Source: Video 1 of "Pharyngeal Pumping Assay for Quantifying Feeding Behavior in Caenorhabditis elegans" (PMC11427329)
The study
A methods paper. The authors film freely moving C. elegans on a bacterial lawn (E. coli OP50-1 on an NGM agar plate) with a stereomicroscope and camera, then count movements of the pharynx, the neuromuscular feeding pump, by eye in slowed playback for 30 s.

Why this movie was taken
It is the representative recording of one N2 (wild-type) worm. The file path on screen includes "N2(mani)_Con_2", probably an untreated control; its exact age is not stated. Brightfield, no fluorescent marker; Leica M165 FC, 2x objective, exposure 4.87 ms. It is a desktop recording made with VLC (protocol setting 50 frames per second) of the Leica live window, so software panels and VLC dialogs are visible and may cover part of the image. Many frames are repeats. The worm is unrestrained and the plate is moved by hand to keep it in view, so background shifts are not all worm movement. The VLC counter reads 00:42 in the last frame; no scale bar.

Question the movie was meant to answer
Can individual pharyngeal pumps be seen and counted in a freely moving worm, and how often do they occur?

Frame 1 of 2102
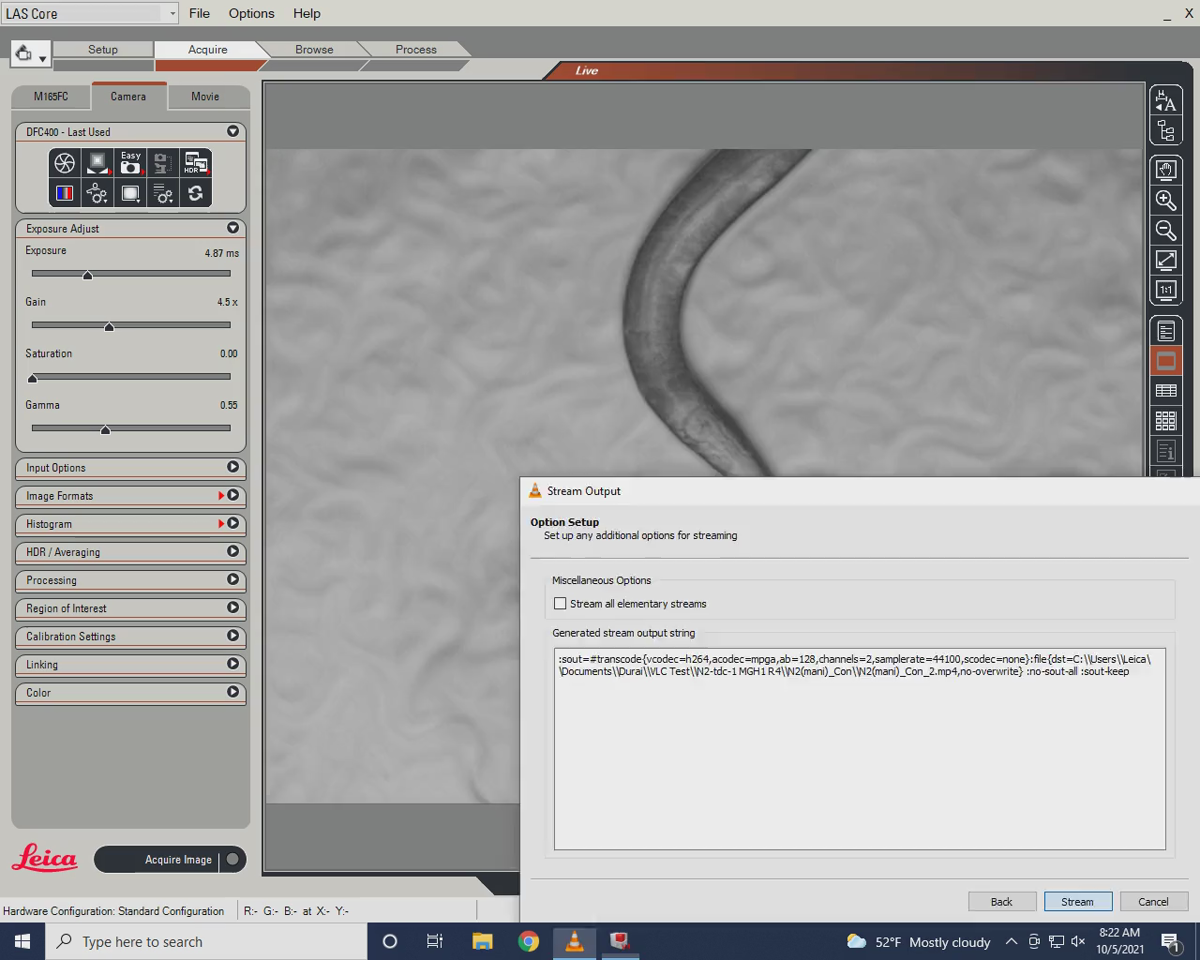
The system is a feeding worm, whose pharynx is a tube of muscle that sucks in bacteria, traps them and crushes them before passing them to the intestine. From other work, each pump is a near-simultaneous contraction and relaxation of the corpus, anterior isthmus and terminal bulb: contraction opens the lumen and draws in fluid and bacteria, then relaxation expels the fluid and retains the cells. The cuticular grinder in the terminal bulb breaks them up. Cholinergic MC neurons pace the muscle, glutamatergic M3 neurons hasten relaxation, and serotonin raises the rate on food, typically to about 4 pumps per second in well-fed adults. The assay asks whether these brief strokes can be counted while the animal crawls freely.

The worm now holds a smooth, deep body bend, the posture body-wall muscles produce in crawling when one side contracts and the opposite side relaxes, although one frame cannot show movement or its direction. Its granule-rich intestine probably accounts for the long, dark interior. Beyond it, the body becomes paler and more structured just before the dialog covers it, so this is probably the pharyngeal end, with the head hidden. Pumping cannot yet be judged.

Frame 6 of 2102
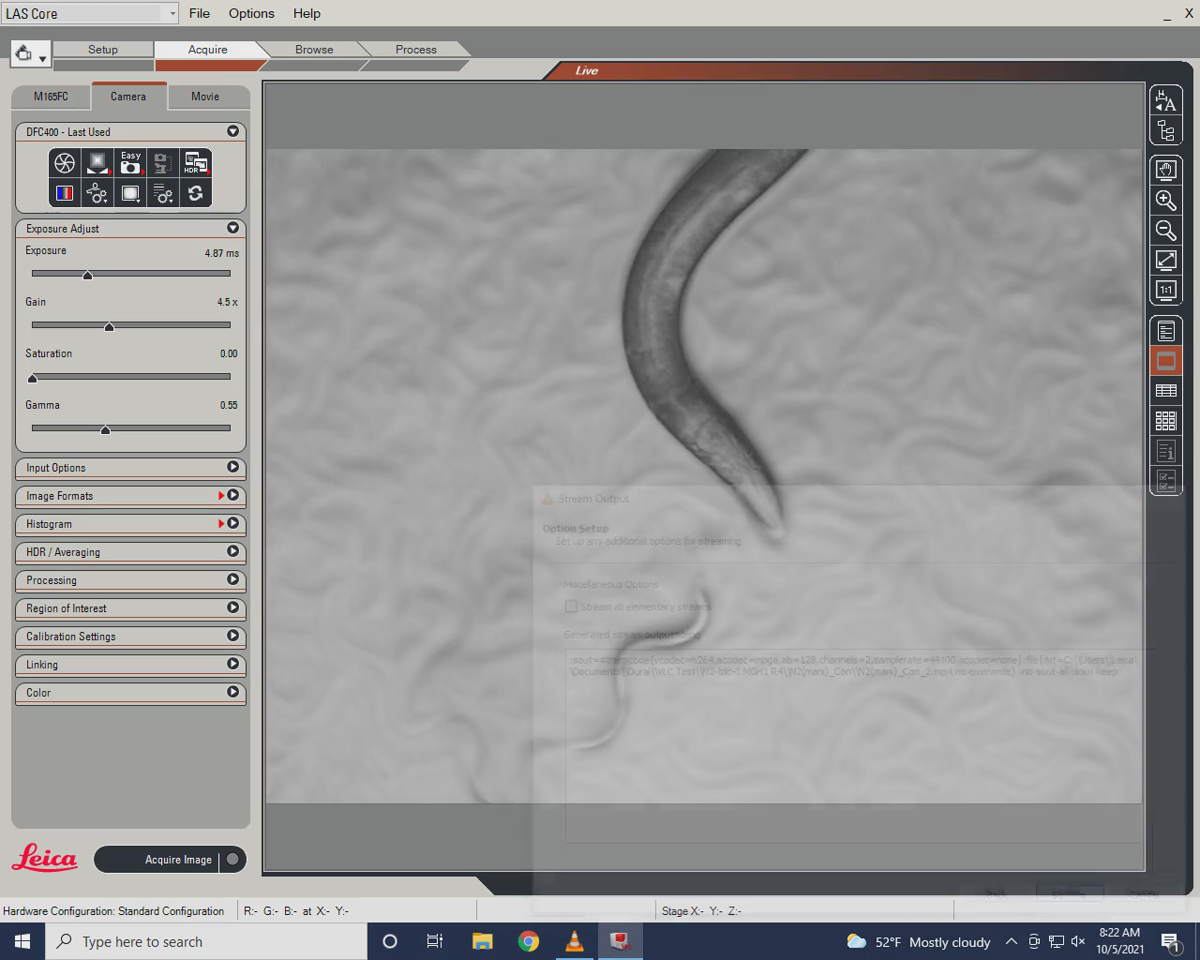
The anterior end is now exposed. The body narrows over a short distance to a pale, fairly blunt tip, which fits a head better than the long, whip-like tail of a hermaphrodite and so strengthens the earlier identification. The mottled region behind the tip is probably the pharynx, lying ahead of the darker intestine, but its two bulbs and grinder cannot yet be separated, so a tail is not fully excluded.

The worm keeps almost the same deep bend, as expected because only about 0.1 s has passed, a small part of a crawling cycle. At about 4 pumps per second each cycle would last about 250 ms, so this interval is also shorter than one cycle. No stroke can be identified, and this does not mean that pumping has stopped.

The thin, sinuous form near the head could be a young larva or a track in the lawn; its movement would distinguish them.

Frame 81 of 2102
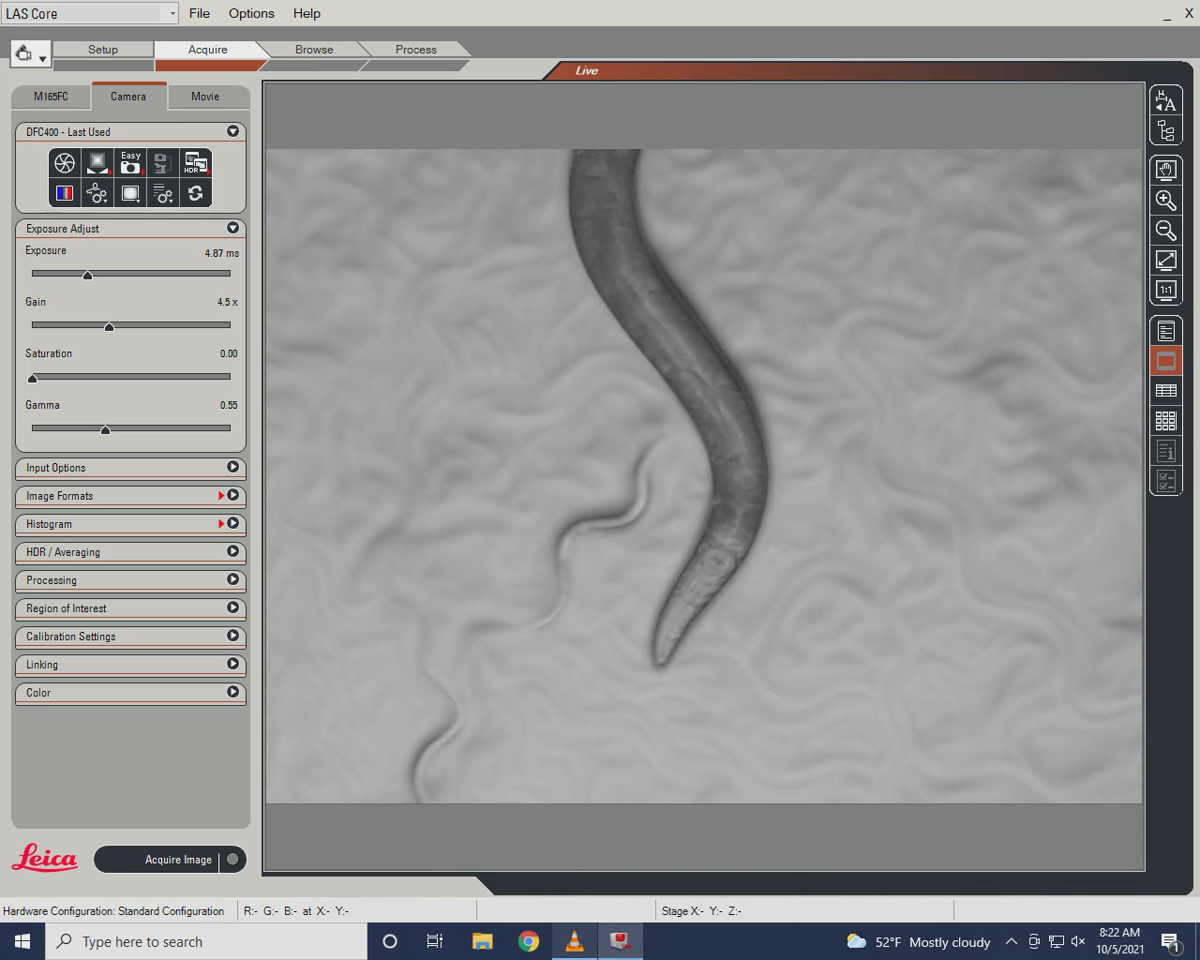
The worm is crawling forward, driving a bending wave from head to tail. Over about 1.5 s its tip advances roughly four body widths across the lawn, judged against marks in the lawn because the plate also shifts. The head swings to the opposite side, and that new bend first forms at the pharynx and then lies behind it, turning the C-shape into an S. From other work, B-type cholinergic motor neurons excite muscle on one side while GABAergic D neurons relax the other, and stretch sensing passes each bend backward.

Leading with this end supports its identity as the head. A rounded structure where the pale region meets the dark intestine is probably the terminal bulb, which holds the grinder. Its centre changes shape rhythmically about 4.3 times per second, while the intestine just behind it shows no such rhythm. Crawling alone would move both, so this is most likely grinder strokes: about six pumps in this interval, close to the rate known for feeding adults.

The sinuous form keeps its shape and shifts with the lawn, so it is probably a track rather than a moving larva.

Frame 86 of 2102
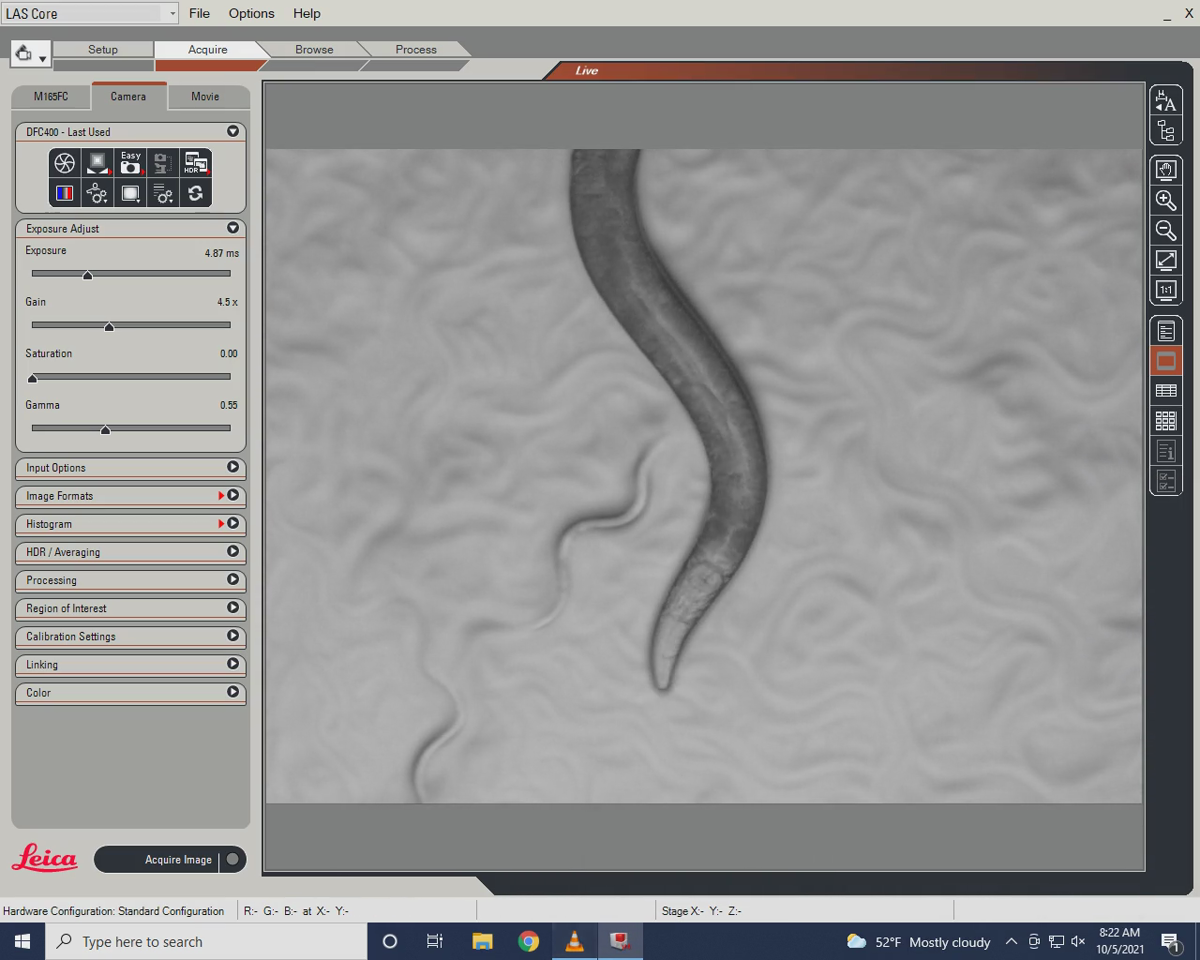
The worm continues forward, and its head muscles are starting the next bend. In about 0.1 s the tip advances by roughly 0.4 of a body width. The lawn and its track hold still, so this is the worm's own movement rather than the plate's. The S-curve stays almost fixed on the agar while the body slides through it, as expected when a crawling worm grips its groove with little slip. The tip, which had been angled to one side, now straightens and begins to turn back, so bending probably still starts at the head before passing backward.

The rounded structure next to the dark intestine now shows a small dark centre, which strengthens its identification as the terminal bulb and probably marks the grinder. It travels with the head, and its distance from the tip is almost unchanged. No grinder stroke separate from crawling can be identified. The interval is shorter than one expected pump cycle, so this gives no evidence about rate.

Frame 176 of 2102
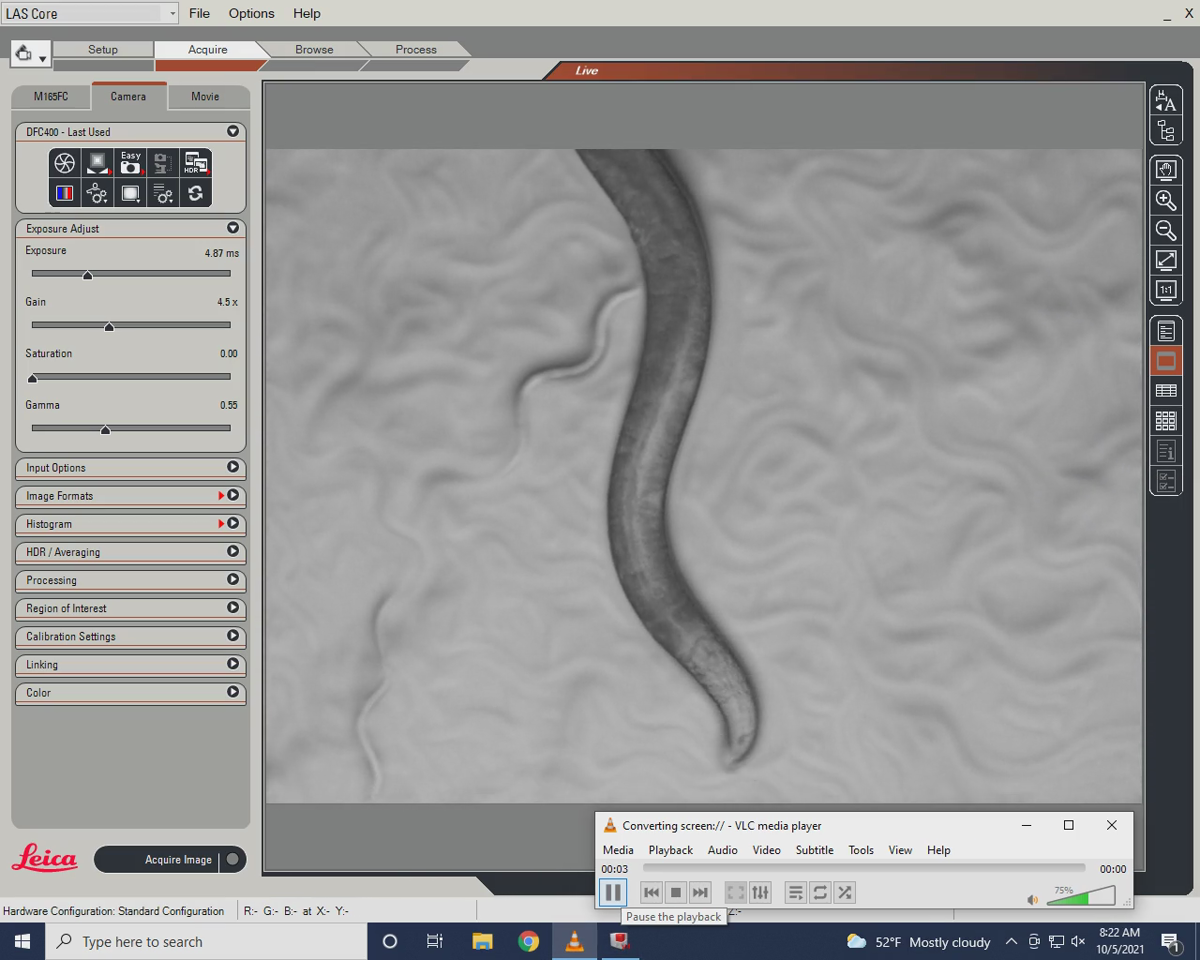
The worm takes in a visible particle while it crawls, and its pharynx works on it stroke by stroke. About 0.9 s into this 1.8 s interval a dark spot appears inside the corpus just behind the mouth, immediately after the nose tip briefly darkens. The spot then hops backward by roughly 0.2 of a body width and returns, so it is not part of the mouth. It is probably a food clump, or perhaps a small air bubble taken in as the nose broke the surface film. The grinder changes shape about 4.4 times per second over the same time, or about eight pumps. Suction during contraction and slippage during relaxation would explain the shuttling.

Meanwhile crawling continues: the tip crosses about four body widths of lawn, after allowing for the plate's shift. It swings across to the opposite side within about 0.6 s, holds that heading, then curls back at the end, and the earlier pharyngeal bend passes back along the intestine. The turns are about 1.6 s apart, suggesting a cycle near 3 s. In other work, head motor neurons such as SMD and RMD help drive such swings, and food slows crawling.

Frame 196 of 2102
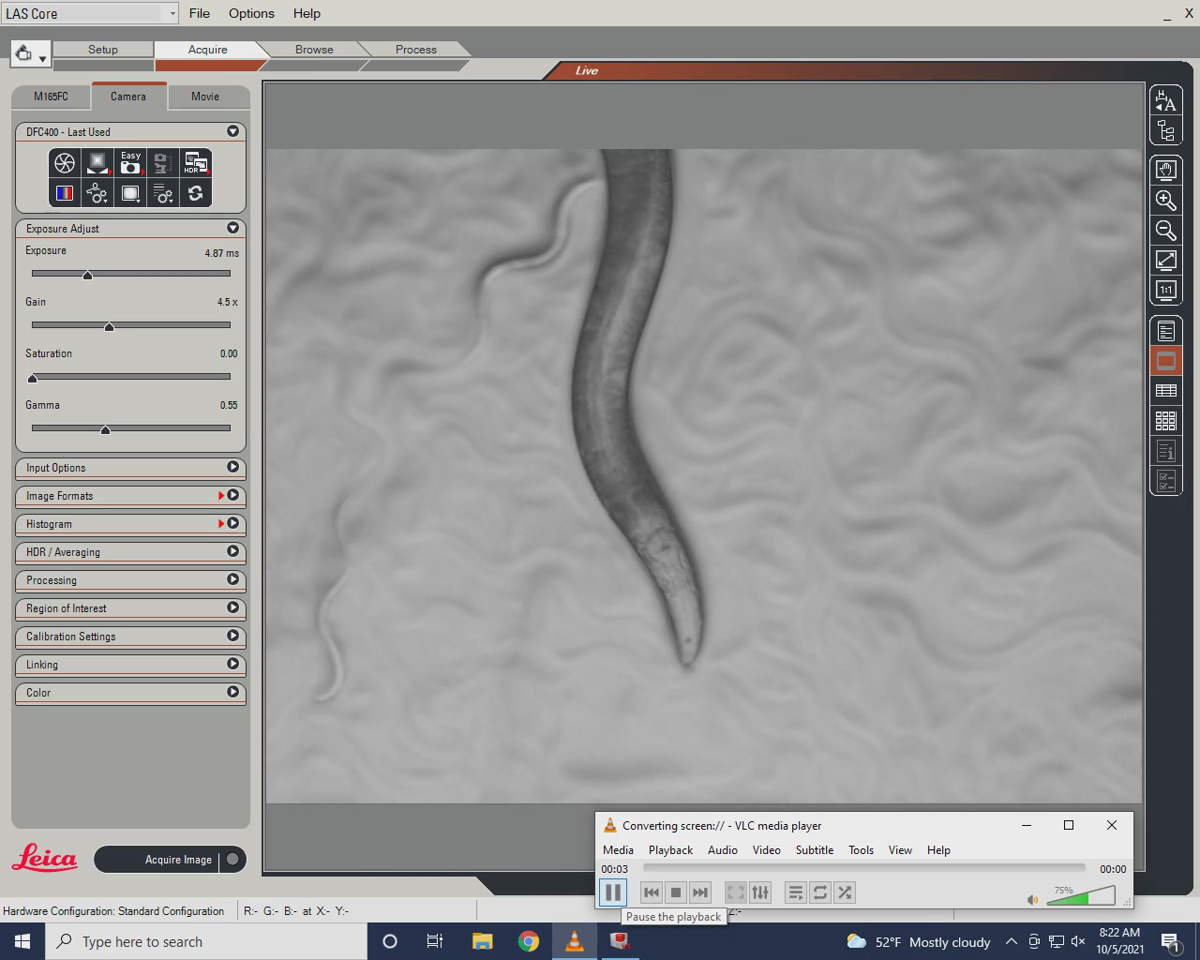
The worm has almost stopped crawling, yet it keeps pumping. Over about 0.4 s nearly all of its apparent shift matches that of the lawn track, so the plate moved. Relative to the track, the tip, terminal bulb and main body bend end within about 0.2 of a body width of where they began. At the earlier pace the worm would have advanced nearly one width.

The dark particle in the corpus jumps backward and returns twice, with the jumps about 0.24 s apart, as expected for two pumps near 4 per second. The strokes therefore do not depend on forward movement. From other work, the pharynx has its own largely independent network of 20 neurons (PMC4791602), which fits this separation.

The head also remains active: its curl persists for most of the interval, then straightens over the last 0.06 s or so, while the body behind holds its shape. Head muscle has probably shifted its balance between the two sides without launching a body wave, which weakens the earlier 3 s cycle estimate. Worms in other studies pause briefly on food, sometimes before reversing, but no clear reversal is visible here. The terminal bulb and its dark centre, probably the grinder, are now clearer.

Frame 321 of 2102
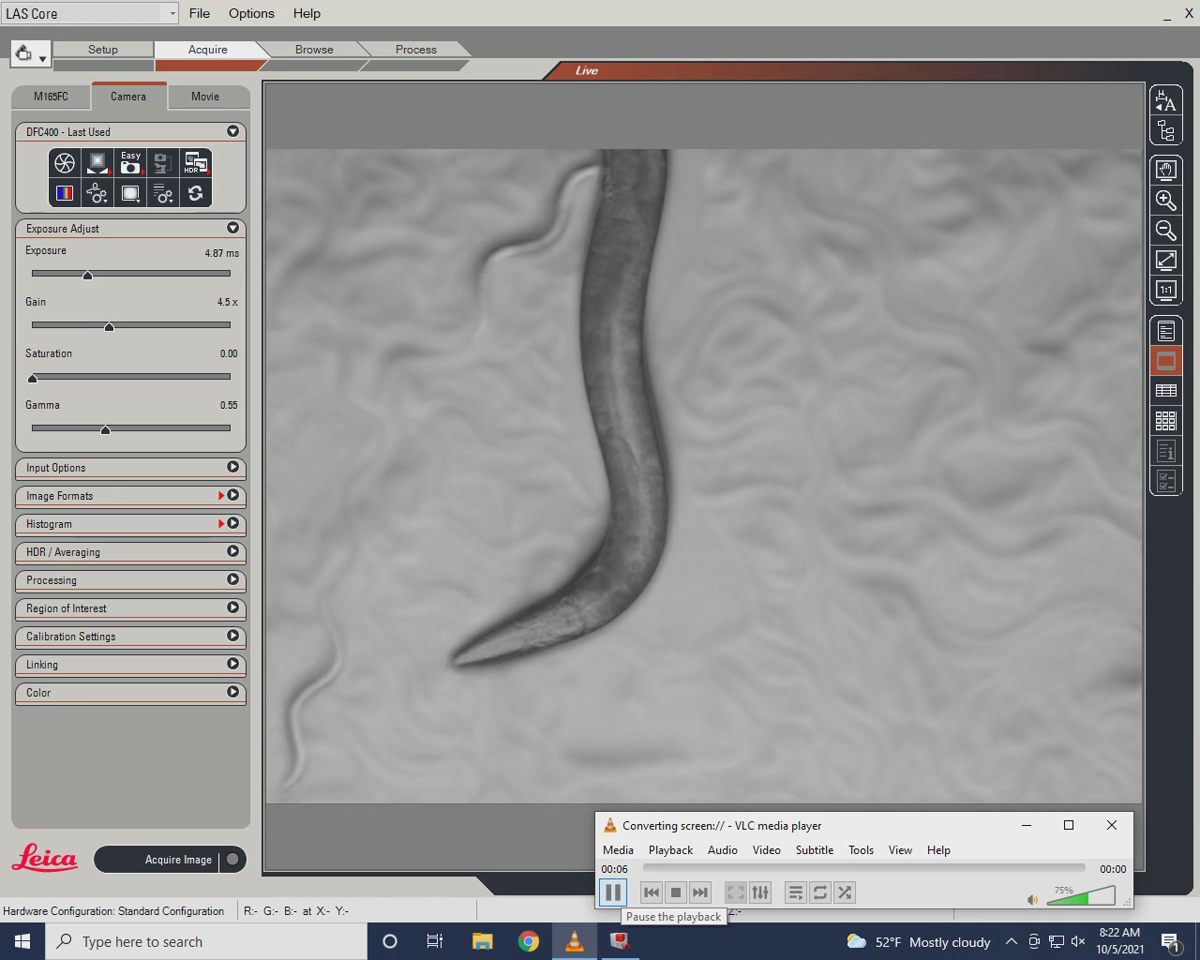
The worm swallows material while standing almost still, then resumes crawling. The dark particle keeps hopping within the front of the corpus, then moves back by about half a body width within 0.08 s, at about 0.65 s. That leaves it roughly halfway between mouth and terminal bulb, probably in the anterior bulb, where it stays until the bending head hides it. One strong stroke probably carried it there after several that only shuttled it. Food fits this, or a small air bubble; a particle on the cuticle would not hop in step with pumping. The grinder keeps a rhythm near 4.4 per second, about 11 pumps here.

Meanwhile the body slips back by about a quarter of a body width, too little to call a full reversal, while the head swings to one side, then sweeps to the other. Forward crawling returns over roughly the last second: the bulb advances nearly two body widths, and the new bend passes from pharynx to anterior intestine. Head bending thus seems to lead the restart, and pumping does not wait for it.

The track beside the body stays fixed, but a second thin form farther off progresses along a winding path, so that one is probably a young larva.

